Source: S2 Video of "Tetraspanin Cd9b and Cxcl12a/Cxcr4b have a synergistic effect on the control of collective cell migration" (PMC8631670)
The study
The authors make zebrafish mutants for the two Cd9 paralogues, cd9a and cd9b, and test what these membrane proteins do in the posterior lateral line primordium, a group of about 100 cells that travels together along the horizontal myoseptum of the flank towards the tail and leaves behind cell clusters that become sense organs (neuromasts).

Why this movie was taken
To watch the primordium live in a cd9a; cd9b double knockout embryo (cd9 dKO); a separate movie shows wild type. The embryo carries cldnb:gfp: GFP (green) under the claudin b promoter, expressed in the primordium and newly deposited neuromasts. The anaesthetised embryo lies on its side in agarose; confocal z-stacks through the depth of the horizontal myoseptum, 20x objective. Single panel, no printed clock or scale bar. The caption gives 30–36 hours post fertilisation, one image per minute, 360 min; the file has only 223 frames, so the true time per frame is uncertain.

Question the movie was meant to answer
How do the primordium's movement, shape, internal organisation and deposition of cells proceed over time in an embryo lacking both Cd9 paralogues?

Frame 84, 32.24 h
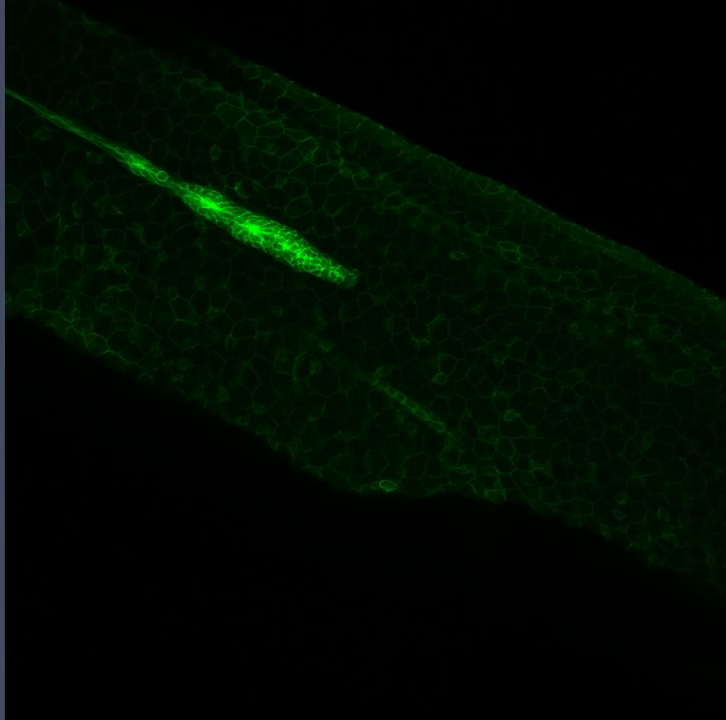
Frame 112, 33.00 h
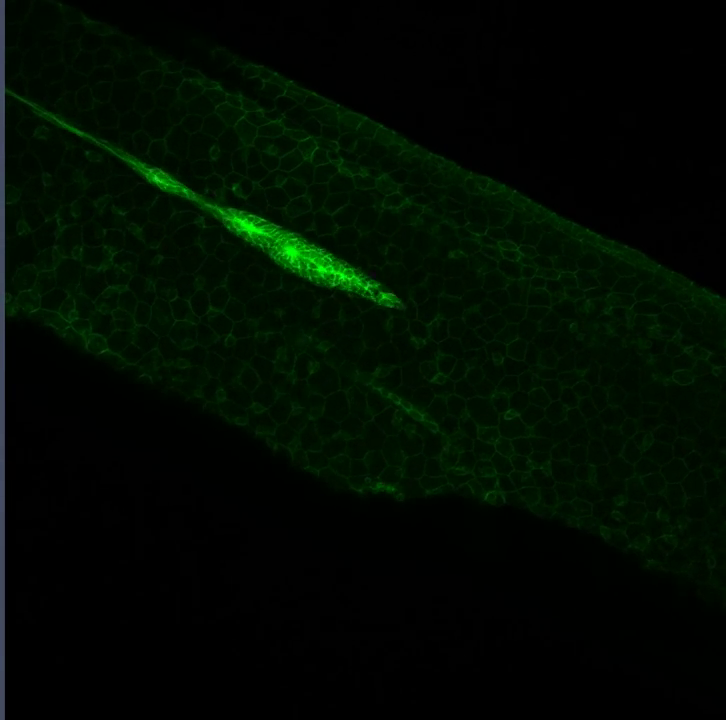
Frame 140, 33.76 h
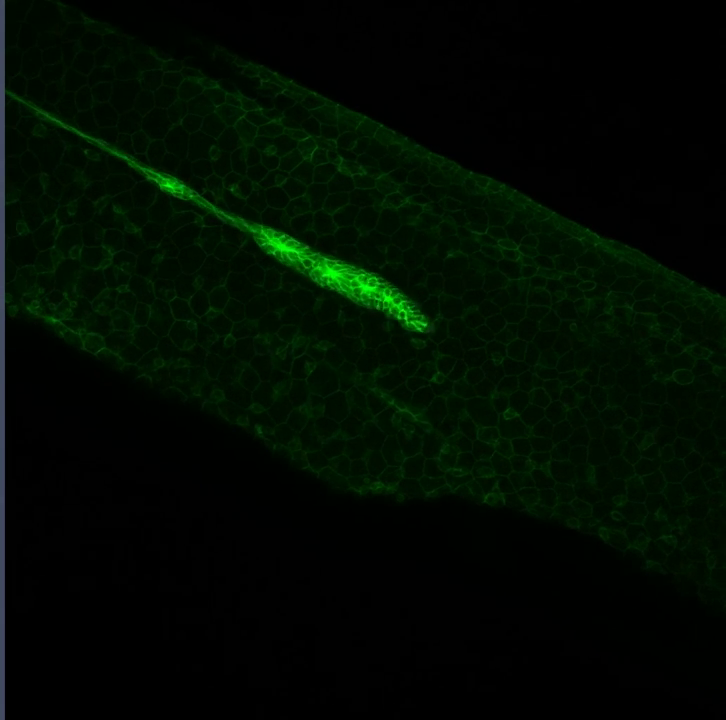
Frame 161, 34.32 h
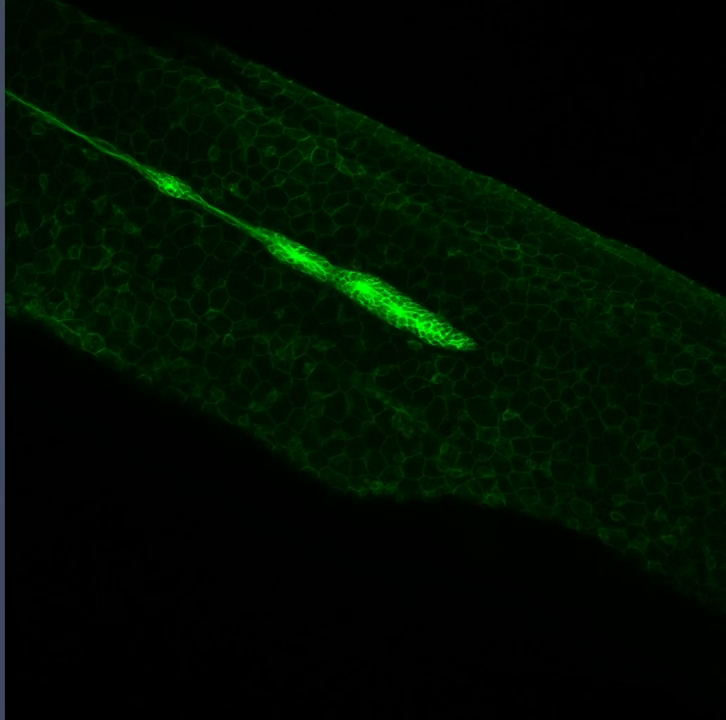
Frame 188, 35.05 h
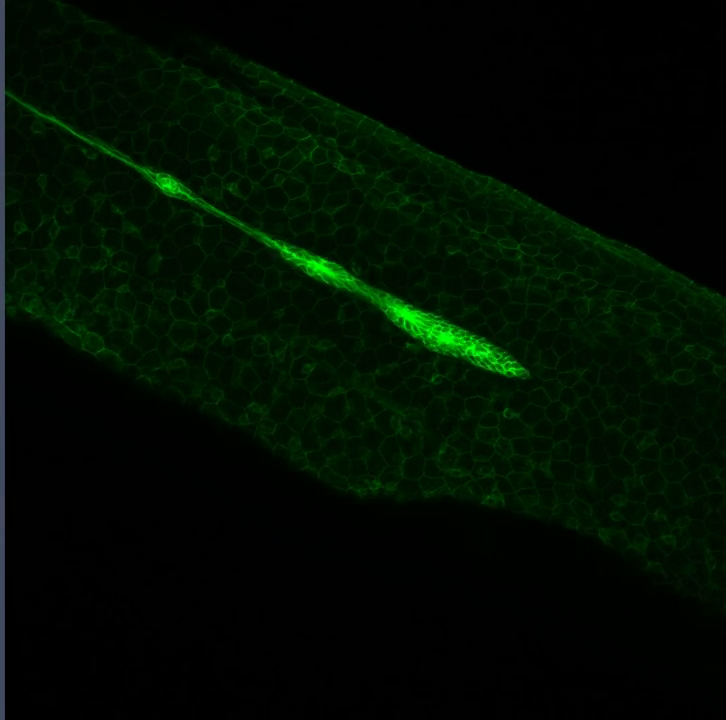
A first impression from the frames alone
A tip cell rounds and divides while the front nearly stalls, yet the rosettes keep advancing. Seen: the tip gains very little ground from about 33.0 to 33.5 h. A single sphere sits at the apex (33.24, 33.41 h), is replaced by two smaller cells, and the tip then regains speed. The rosette centres keep moving, so the front part of the body shortens. The earlier notes record a similar event in the paper's wild-type movie. Established: rounding cells usually withdraw protrusions, and lamellipodia occur along the primordium. Inference: the group may tolerate mitosis in its foremost cell because traction is distributed, and leader mitosis may be an ordinary source of speed variation that could be mistaken for a mutant defect. That division causes the stall is not shown.

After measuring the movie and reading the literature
Group's front edge slows when tip cell divides
In all three divisions seen at or just behind the tip of a migrating cell group (one in a mutant zebrafish embryo, two in a normal one) the front edge slowed for a short time, but only in the mutant event did the cells behind clearly keep their pace.

First, what is not shown. Nothing here tests cause: no mitosis was blocked, there is no nuclear label, and there are three events in two embryos, not scored blind. The claim that the rear keeps its pace holds clearly in one event of three.

What is seen. In the cd9 double mutant the apex cell is a sphere at frames 121-127, two smaller cells at 128, and one then flattens and spreads. The front slows with it: 2.17 px/frame before, 0.70 in frames 120-130, 2.40 by 140-150. It is a strong slowing, not a stop, and later than the first reader wrote. The regions 45-130 px behind move at 1.8-1.9 px/frame meanwhile, though a second measure shows a mild dip just after. The front shortens by about 10-15 px. Drift is negligible, and a jump in frame difference at 112-113 is probably a keyframe. The tip also bends ventrally; I did not measure speed along its curved path.

The wild type has two tip divisions, at frames 90-99 and 229-235; in the first, dim signal lies ahead of the round cell. The three deepest dim-edge dips fall at the three divisions, as do the highest tip scores of a ring detector. Rings 28-64 px back show no relation to tip speed. A three-event permutation gives p 0.0001-0.0014 for the front, which is optimistic given autocorrelation and frames set after seeing the traces.

What goes against it. By the bright edge, slow points without a tip sphere (WT 179, dKO 83) are about as deep as the wild-type events. Single wild-type events reach only percentiles 0.14 and 0.24 on some measures, the body slows with them (0.93 and 1.31 against 1.60), and the bright edge does not lose ground to it.

The likeliest reading is ordinary: a dividing cell rounds and withdraws its protrusion, and the group's edge falls back until daughters spread. The dim fringe does shrink. Distributed traction fits the mutant event and published lamellipodia but is inference. The slowing is not specific to the mutant.

The source paper reports proliferating cells at the leading edge but no speed. By eye its Fig 6 panels B to B' span this division. Leader division during migration is known in trunk neural crest, and induced slowing of primordium leaders is known. What remains new is a timing link, three of three.

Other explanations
1. Edge geometry only: the protrusion goes and the apparent edge falls back, no cell slows. For: fringe 10 to 3 px; tip bending, unmeasured. Against: the bright edge also slows to 0.70 px/frame. About 30% as the whole account; certainly part.
2. Another cause slows the tip, or in WT the whole primordium, and division is incidental. For: WT body slows in both events; slow-downs without tip sphere. Against: 3 of 3 coincidence; no relation for rings 28-64 px back. About 15%.
3. Slowing promotes division. Against: dKO moves 2.17 before and 1.88 as rounding begins. About 5%.
4. Drift, splice or compression. Against: checks for dKO. WT frames update unevenly, which weakens its body speeds. About 3%.
5. A cd9 defect. Against: WT shows the slowing in 2 of 2. About 2% for the slowing itself; that the clean decoupling is peculiar to the mutant cannot be excluded with one event.

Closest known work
Nearest opened: PMC9129880 (passages), zebrafish trunk neural crest: 86% of leader cells divide during migration; cell-cycle progression is needed for migration. Same: a leader divides while leading. Differs: single-file chains, no frame-by-frame leader speed through mitosis in the parts read.
PMC12190344 (passages): primordium leaders slowed by cxcl12a manipulation while trailing cells continue; rosettes approach and fuse. Same: front slows, rear continues. Differs: induced, longer, no tip mitosis in the hits. PMC13405218 (not opened; search opening only): appears to be its published version.
PMC7688310 (passages): lamellipodia against tissue and skin. No mitosis passage among the hits.
PMC7841142 (passages): BrdU in leading and trailing zones; no tip kinematics.
PMC3016277 (passages): cells divide during migration.
PMC8631670 (source, opened): leading-edge proliferation, no speed.
Left as new: the timing link between tip division and front slowing in the primordium, 3 of 3 events. Eight title/abstract searches did not show it; full-text mention elsewhere is not excluded. Mitotic rounding with protrusion loss is general knowledge.

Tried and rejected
Splice at 112-113: same spike in WT, probably a keyframe. WT edge at threshold 50 failed on skin background and was dropped. Body speed 15-40 px behind the tip gave implausible near-zero stretches (dKO about 20-30) and was not used. Per-frame shift tests (p near 0) rest on one or two events, so an event-level permutation was used. General front-body decoupling: rejected as a general claim, 1 of 3 clear. 'Division is the largest source of speed variation': dropped, since bright-edge minima without a tip sphere are similar. Not run, calls exhausted: speed along the curved path, blind scoring, numerical match of Fig 6 to frames.

